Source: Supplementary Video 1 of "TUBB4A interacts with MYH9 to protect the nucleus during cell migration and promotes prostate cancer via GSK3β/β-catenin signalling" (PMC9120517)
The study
The authors use CRISPR/Cas9 to knock out TUBB4A in human prostate cancer cell lines (PC3 and DU145) and test what this does to growth, migration, the nucleus and signalling, in culture and in mice.

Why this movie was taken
It is the control half of a pair in an automated live-cell two-dimensional random movement assay. It shows PC3 cells that went through the procedure with a scramble control (TUBB4A intact); its partner, Video 2, shows TUBB4A knockout PC3 cells. Single panel, label-free greyscale transmitted light (printed "10x, Mono"), no fluorescent marker. Cells are on a culture plate (the methods describe a collagen coating) at 37 °C and 5% CO2. The printed text gives 49 intervals, from 00:00:24 to 24:00:16 (h:min:s), so about 30 min per frame over 24 h. No scale bar is visible in the frames shown. The identification rests on file order; the frames do not name the cell line or genotype.

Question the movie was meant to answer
How do control PC3 cells move and behave on a flat surface over 24 h, as a baseline for comparison with knockout cells?

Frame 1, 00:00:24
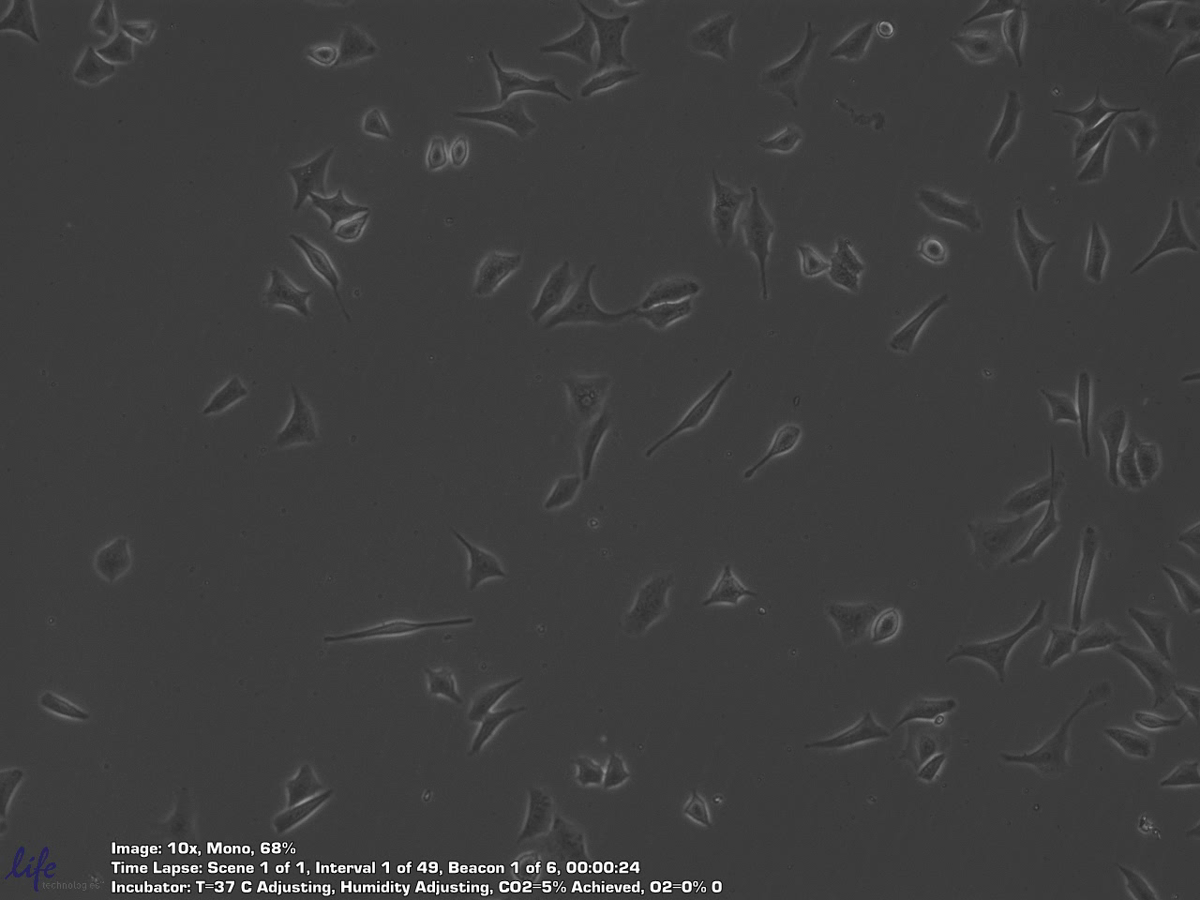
These are probably control PC3 cells, a human prostate cancer line derived from a bone metastasis, with TUBB4A intact. Such cells crawl individually: actin polymerisation pushes out the front, integrin adhesions grip the substrate (here reportedly collagen), and myosin II contraction pulls in the rear. Microtubules, built from α/β-tubulin dimers that can include TUBB4A, help keep the cell polarised, deliver cargo, turn over adhesions and position the nucleus, and they form the spindle at division. The movie records how far and how persistently cells wander without an imposed gradient, as a baseline for the knockout.

The population is already attached and spread, at a density that leaves many cells free to move alone and others touching in loose clusters. Its shapes are mixed, as is usual for PC3: drawn-out spindles, triangular cells with several pointed processes, and broad flat cells. A teardrop cell with a thick body and one long thin process looks polarised, but a single frame cannot say whether that process leads or trails. A few compact cells with bright phase halos are weakly spread; they could be in mitosis, incompletely attached or dying. A close side-by-side pair may be recent daughters. The incubator still reads "adjusting", so early motility may not be at steady state.

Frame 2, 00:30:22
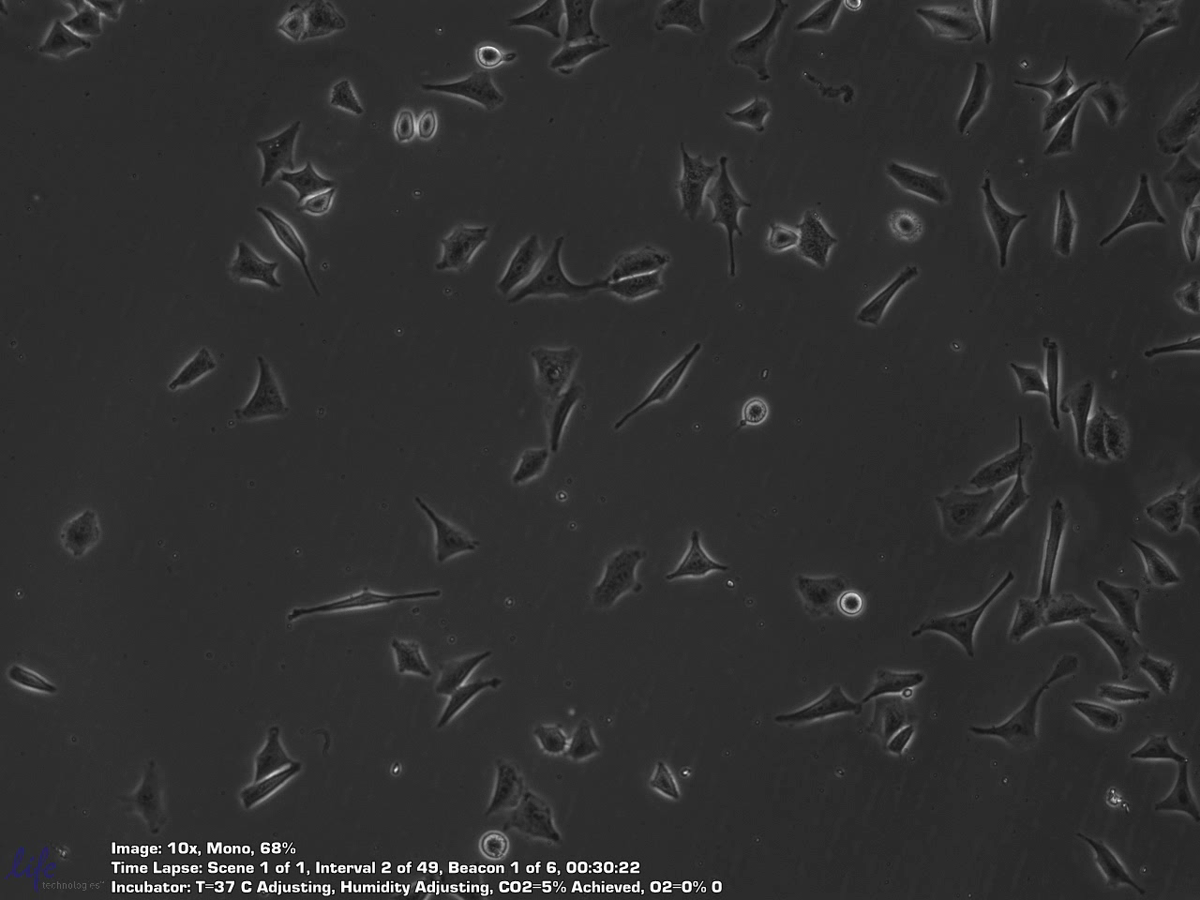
The clearest change is cells shortening and rounding rather than travelling. Nearly all cells appear displaced together by the same amount, so the field itself shifted, and relative to their neighbours most moved little, with modest reshaping at their tips.

The teardrop cell has drawn its long process back into a sphere, leaving a small nub where the process was. Its body hardly moved, so the process was not pulling it forward over this interval. The lemon-shaped cell beside a broad flat neighbour is now a bright sphere, and a stellate cell in the upper field has collapsed to a compact body with a short tail. The first two probably entered mitosis: in other cells, CDK1 activity loosens adhesions, RhoA and myosin II stiffen the cortex, and interphase microtubules are rebuilt into a spindle. Stress-induced retraction or early death remains possible until they divide, respread or fragment.

An already round cell now has a ragged fringe, perhaps respreading or blebbing. The close side-by-side pair remains compact.

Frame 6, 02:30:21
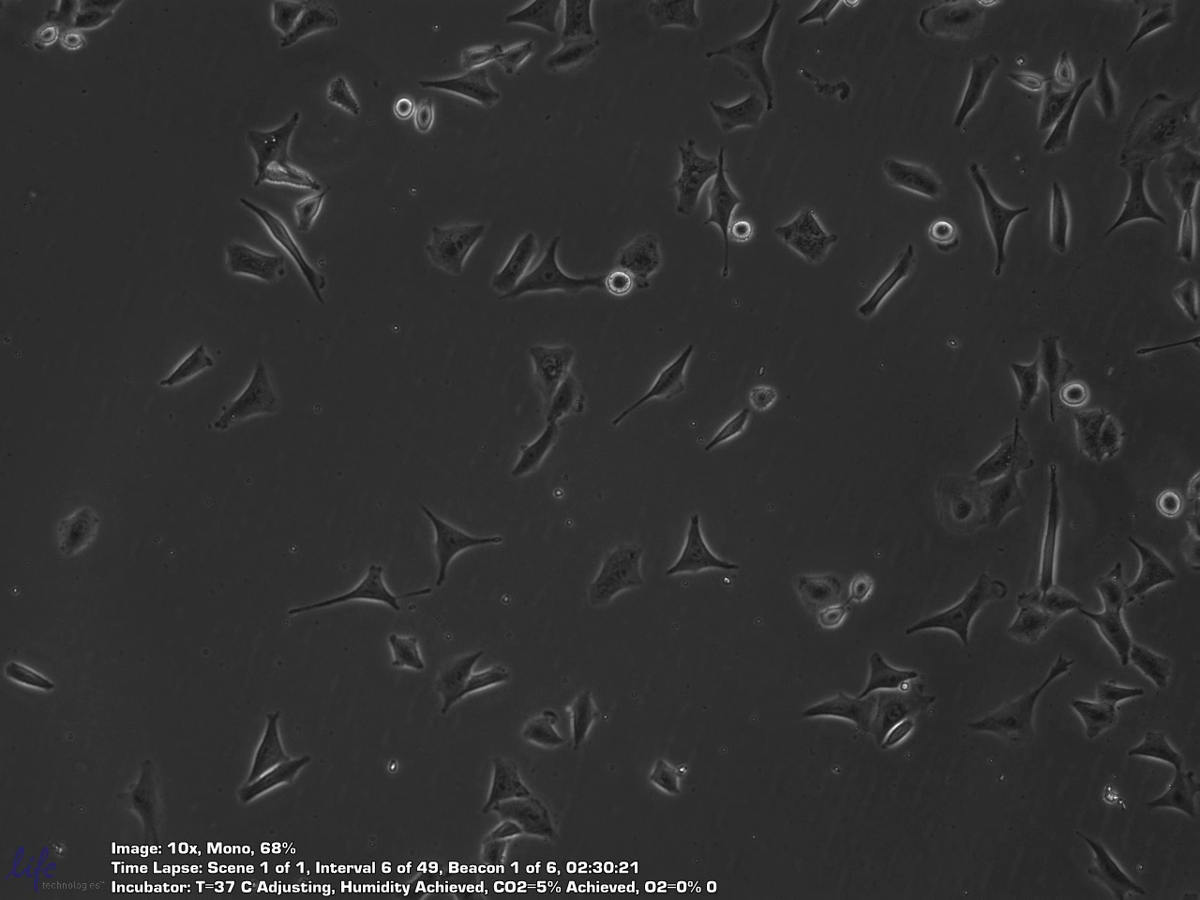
Mitosis dominated this interval. The former teardrop cell and the sphere beside the broad flat cell each became two by 01:00, so their rounding was mitotic. The upper stellate cell also divided, by 01:30, which argues against stress-induced collapse there.

The daughters then readhere: one former teardrop daughter is already a spindle while its sister stays compact, and the pair beside the flat cell is pulling apart with a thin strand still between them, probably an intercellular bridge awaiting abscission. Renewed actin protrusion and integrin adhesion presumably drive this separation.

Other cells have newly rounded. One first left its polygonal neighbour and another moved off a small cluster, so cells crawl almost until they round. Elsewhere a triangular cell extends a new process toward a long spindle. The spindle's facing process thins to a thread while its far end stays anchored and a third arm grows from its middle, so it is probably changing its axis of polarity.

The older bright pair has not spread, weakening the recent-daughters reading, and the fringed cell remains round, shifting as if loosely attached.

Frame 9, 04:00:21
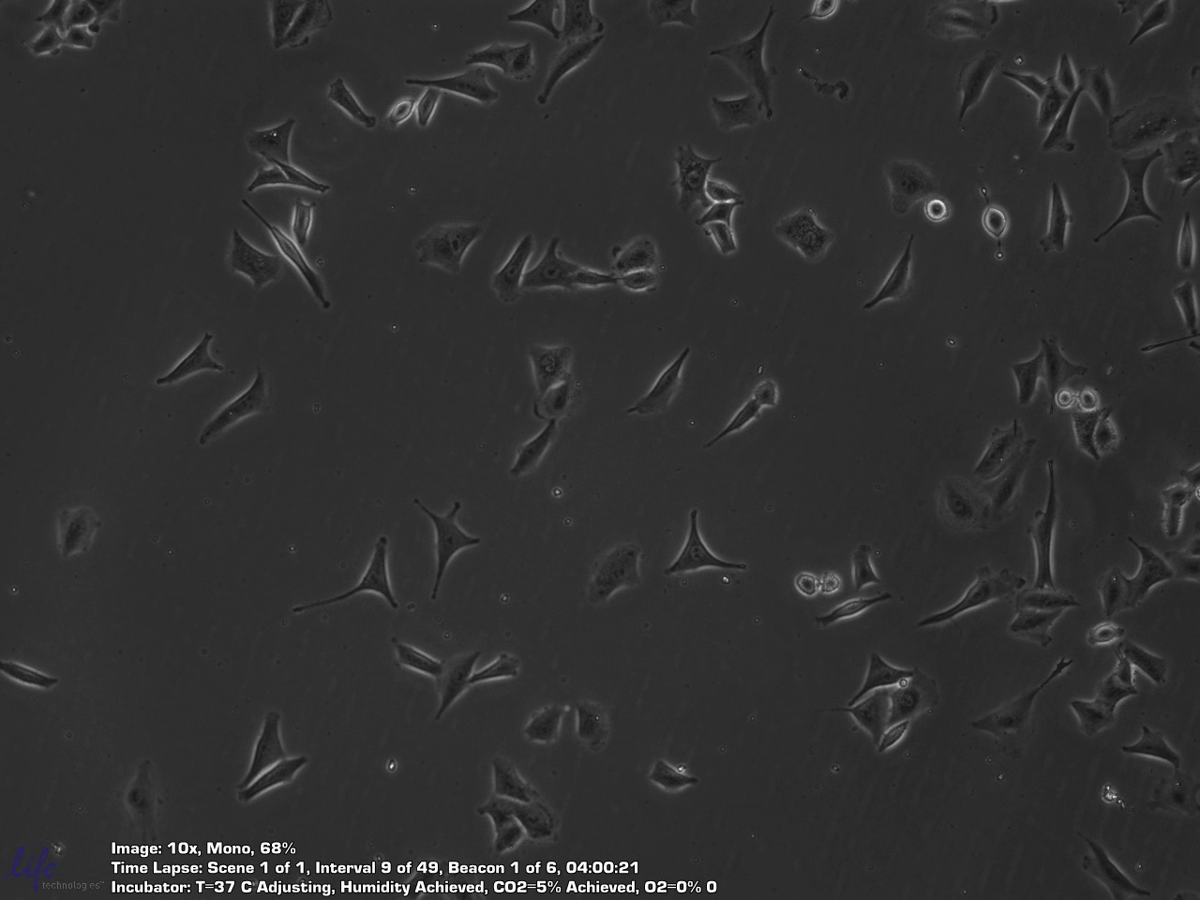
Mitosis and daughter respreading still drive the largest shape changes, while most interphase cells reshape more than they travel. The broad flat cell beside the separating daughters contracts, is a sphere by 03:30 and is two cells by 04:00. Those neighbouring daughters have lost their visible strand and become a spindle and a small triangular cell, consistent with abscission, though a thin bridge could escape detection at this magnification.

Several earlier spheres also divided. One in the centre split by 03:00, and its daughters have already flattened, so adhesion recovers within about an hour. A long stellate cell rounded between 03:30 and 04:00, leaving beaded threads at opposite ends, probably retraction fibres that keep it anchored and could guide spindle orientation and respreading.

A round cell near the upper right stays undivided and shifts position; prolonged mitosis or weak attachment would fit. Compact bright pairs toward the upper left are now flattening, making slow-spreading daughters plausible again. Elsewhere, the former long spindle loses the thread facing its triangular neighbour by 03:30 while its newest arm lengthens. It stays three-pointed and reorients with little net movement.

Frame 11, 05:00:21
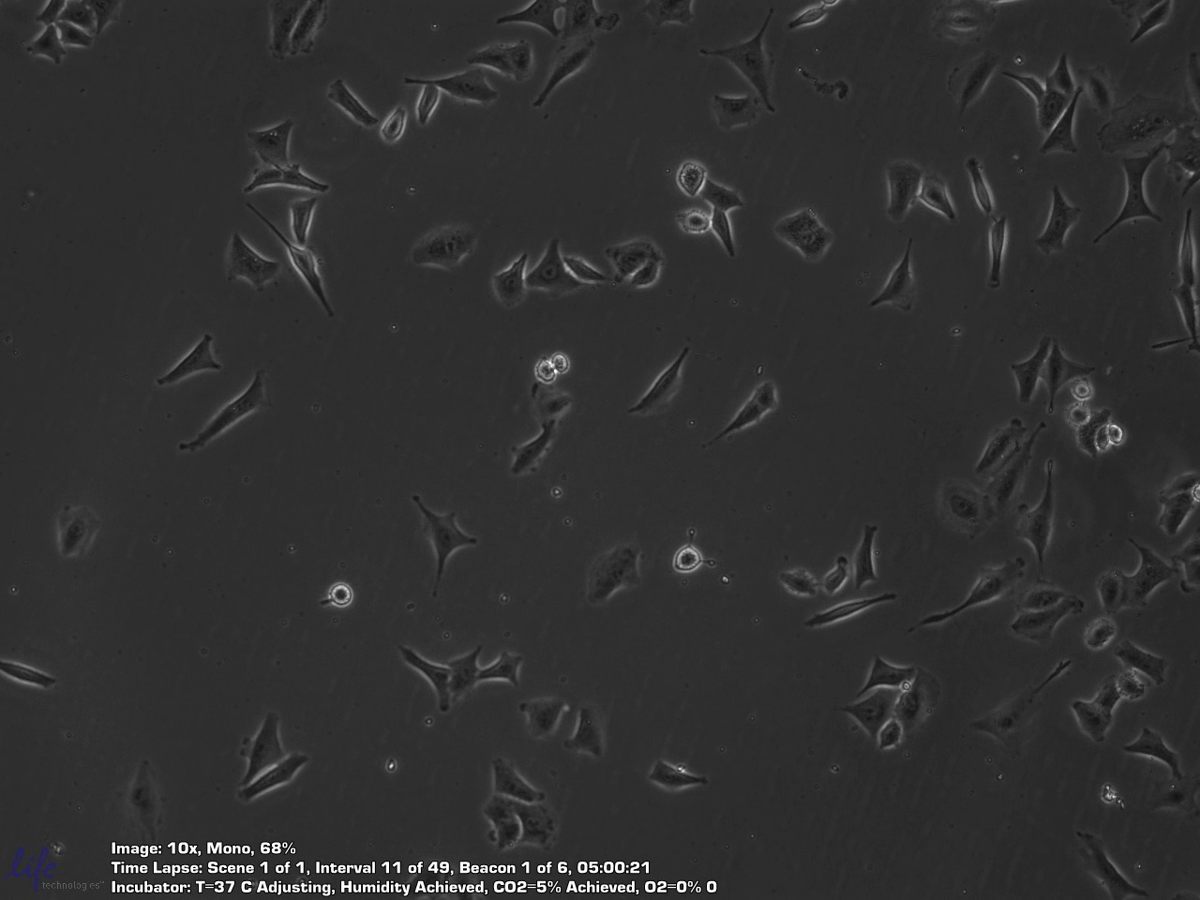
Mitosis still sets the pace, and some control cells pass from spread to divided within an hour. The polygonal cell at the top of the central trio contracts to a shield shape by 04:30 and is a bright touching pair by 05:00. The cell with beaded threads divided along the line of those threads, and its daughters are now two spindles end to end. That fits retraction fibres orienting the spindle and guiding respreading, though one case cannot prove it.

Two cells with long processes, one triangular and one with a drawn-out tail, stayed spread through 04:30 and are spheres by 05:00, so adhesions are dismantled in under 30 minutes, probably on mitotic entry. Two cells in the upper central cluster also rounded.

The undivided round cell beside the flat cell has respread as a single spindle, which favours weak attachment over prolonged mitosis, although mitotic slippage remains possible. Most interphase cells barely travelled; one left-side spindle lengthened at its lower tip.

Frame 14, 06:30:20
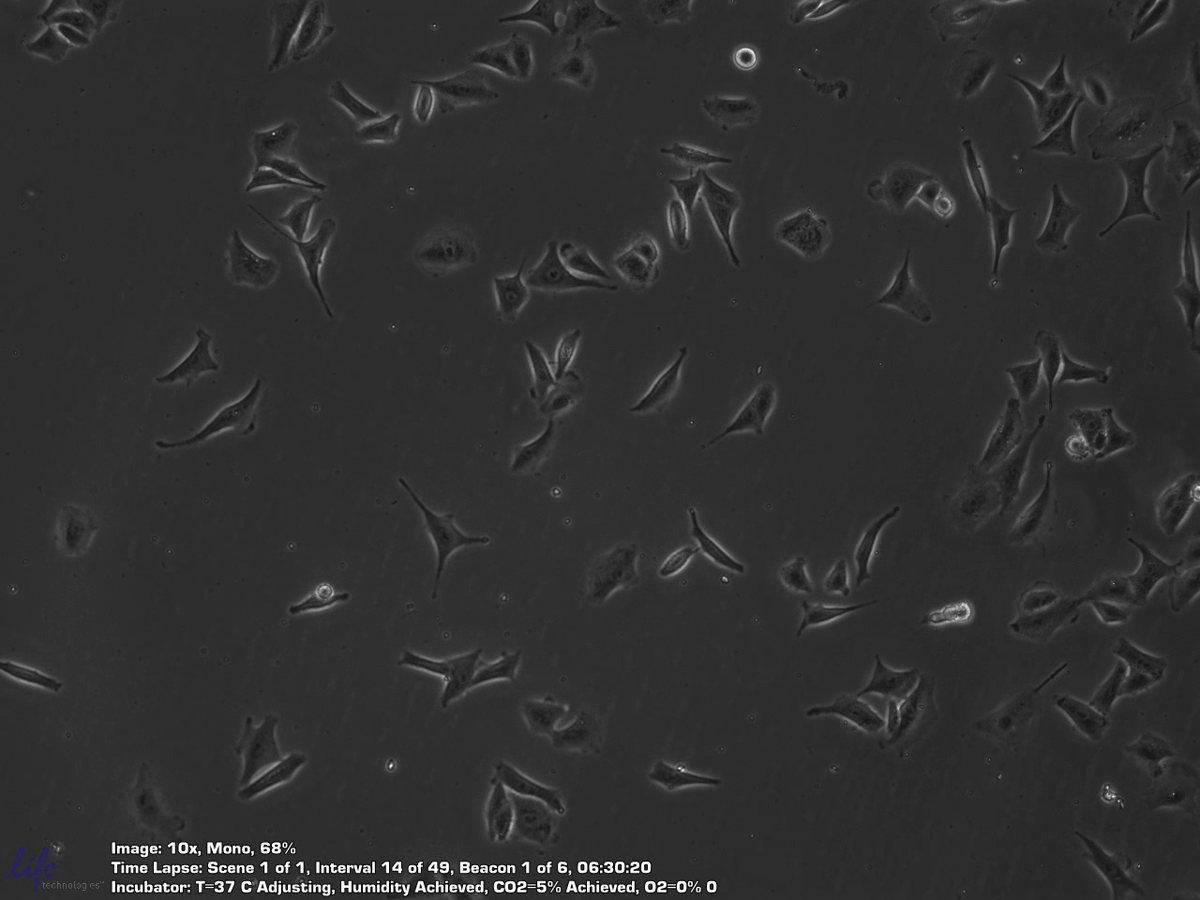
Both long-processed cells that rounded last interval divide by 05:30, confirming mitotic entry. In the one with threads, one daughter becomes a spindle spanning the mother's upper and right-hand processes, and its sister spreads out to where the tip of the mother's third process had been, although no thread was visible there. Together they refill the mother's footprint, as expected if retained adhesions act as a shape memory (PMC7614879). In the left-hand pair, one daughter is already a flat spindle at 06:30 while its sister remains a bead on top of it, so readhesion is unequal.

New cells keep entering. The cell that had respread beside the flat cell at upper right rounds again by 05:30 and splits by 06:00; a cell that had just slipped out of mitosis should not divide so soon, so its earlier rounding was probably weak attachment. The large stellate cell at the top thins its arms, then rounds. A long-tailed cell balls up, then becomes a bright, ragged elongated body, which could be cytokinesis or blebbing.

In the upper central cluster one rounded cell divides by 05:30 and its daughters part on a thin strand; the other respreads undivided. Two older sisters beside them, born at 03:30, now share one outline that appears to hold two nuclei, so their cytokinesis may have failed, although close overlap is possible.

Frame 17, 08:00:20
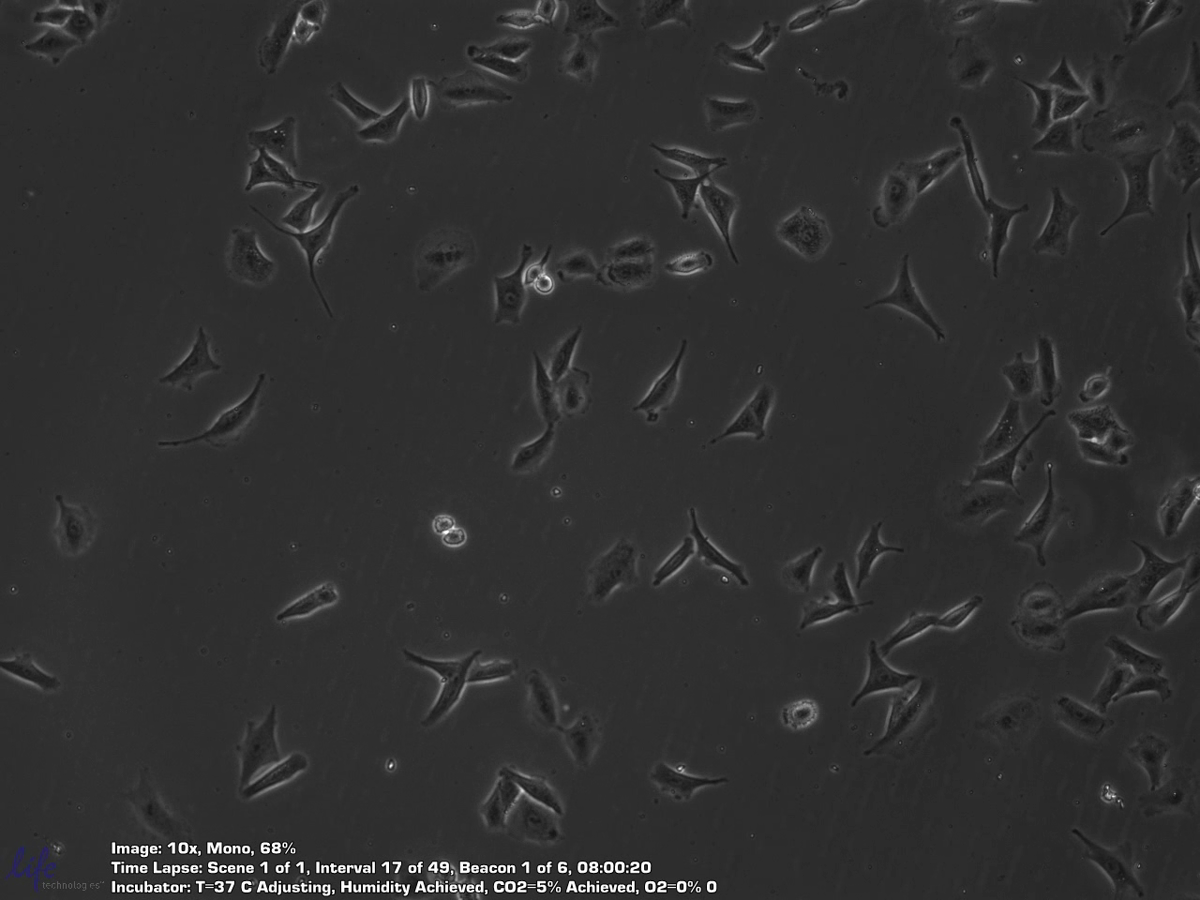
Division is a steady background process here rather than a burst: about five of roughly a hundred visible cells split in 90 minutes, compatible with a cycle of about a day. The isolated three-armed cell holds its arms at 07:00, is a teardrop at 07:30 and two spheres at 08:00, so long processes do not delay mitosis. The large triangular cell in the row above the central trio also rounds and splits in that hour.

The ragged body, now two end-to-end spindles, was dividing, not merely blebbing; its sister lingered as a bead through 07:30, another case of unequal readhesion. The top sphere divided by 07:00, and its daughters are spread at 08:00.

A nearby spindle rounds, then lengthens without a clear split, so mitosis is unproven. Interphase cells repolarise more than they migrate: a curved cell becomes three-pointed, and a flat cell withdraws its long process without rounding. Local shifts in actin protrusion and adhesion turnover probably drive both.

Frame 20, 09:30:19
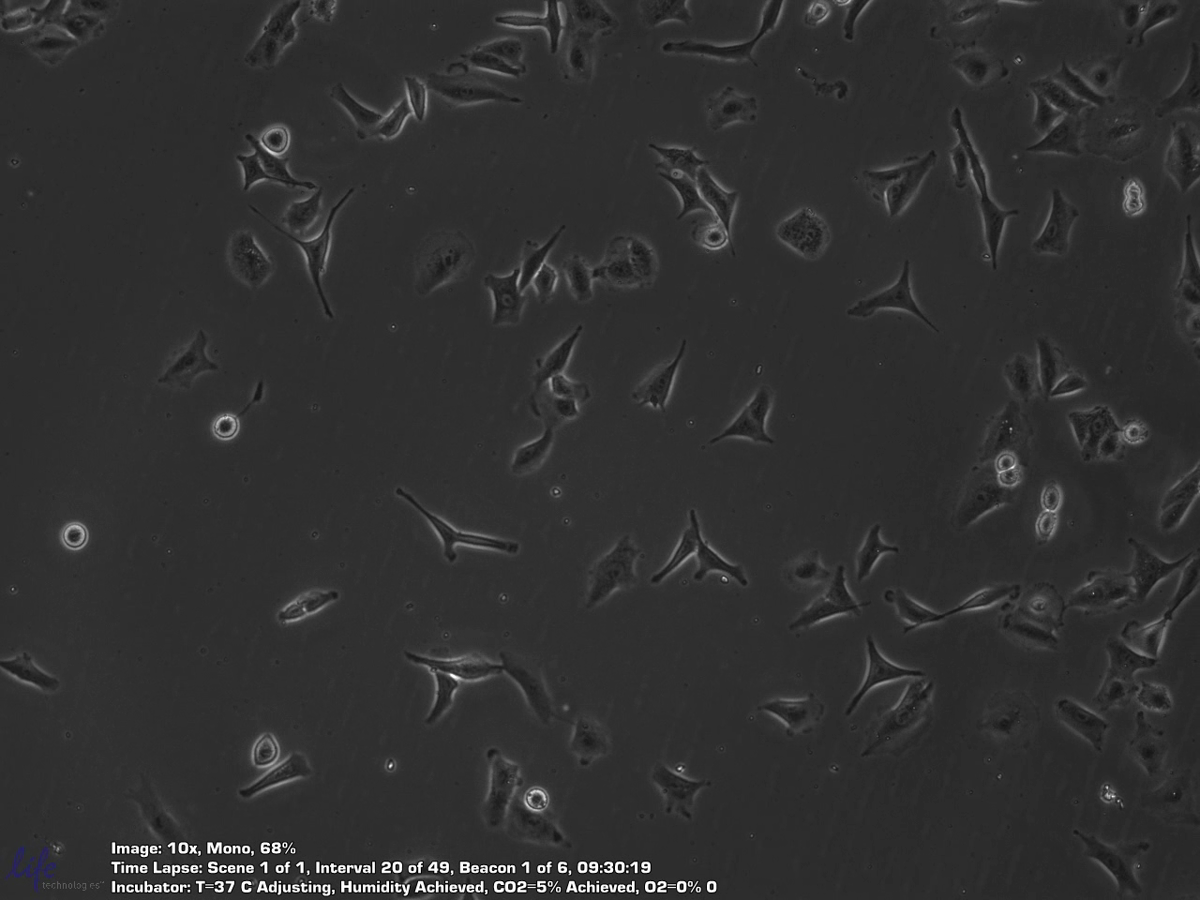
Mitotic entry has picked up, so "steady" in the last note held only for that interval. Three spread cells reach two-cell shape by 09:30. The one lying across flat neighbours rounds by 08:30 and is split at 09:00. The teardrop beside it takes half an hour longer, and its daughters line up along the parent's long axis, again consistent with adhesion geometry orienting the spindle. A tailed cell at upper right goes from spread at 09:00 to a pinched pair at 09:30. About five more cells have rounded, their divisions unproven. One, a long left-side spindle, leaves a dark tip behind on a thin thread, probably a still-adherent process.

The isolated three-armed cell's daughters flatten by 08:30 and stretch end to end, whereas the pair on top of flat neighbours is still compact, perhaps because substrate access is limited. One ragged round cell respreads undivided, so rounding alone does not prove mitosis. Most interphase cells barely travel, although a small bright cell joins a neighbouring pair and flattens there.

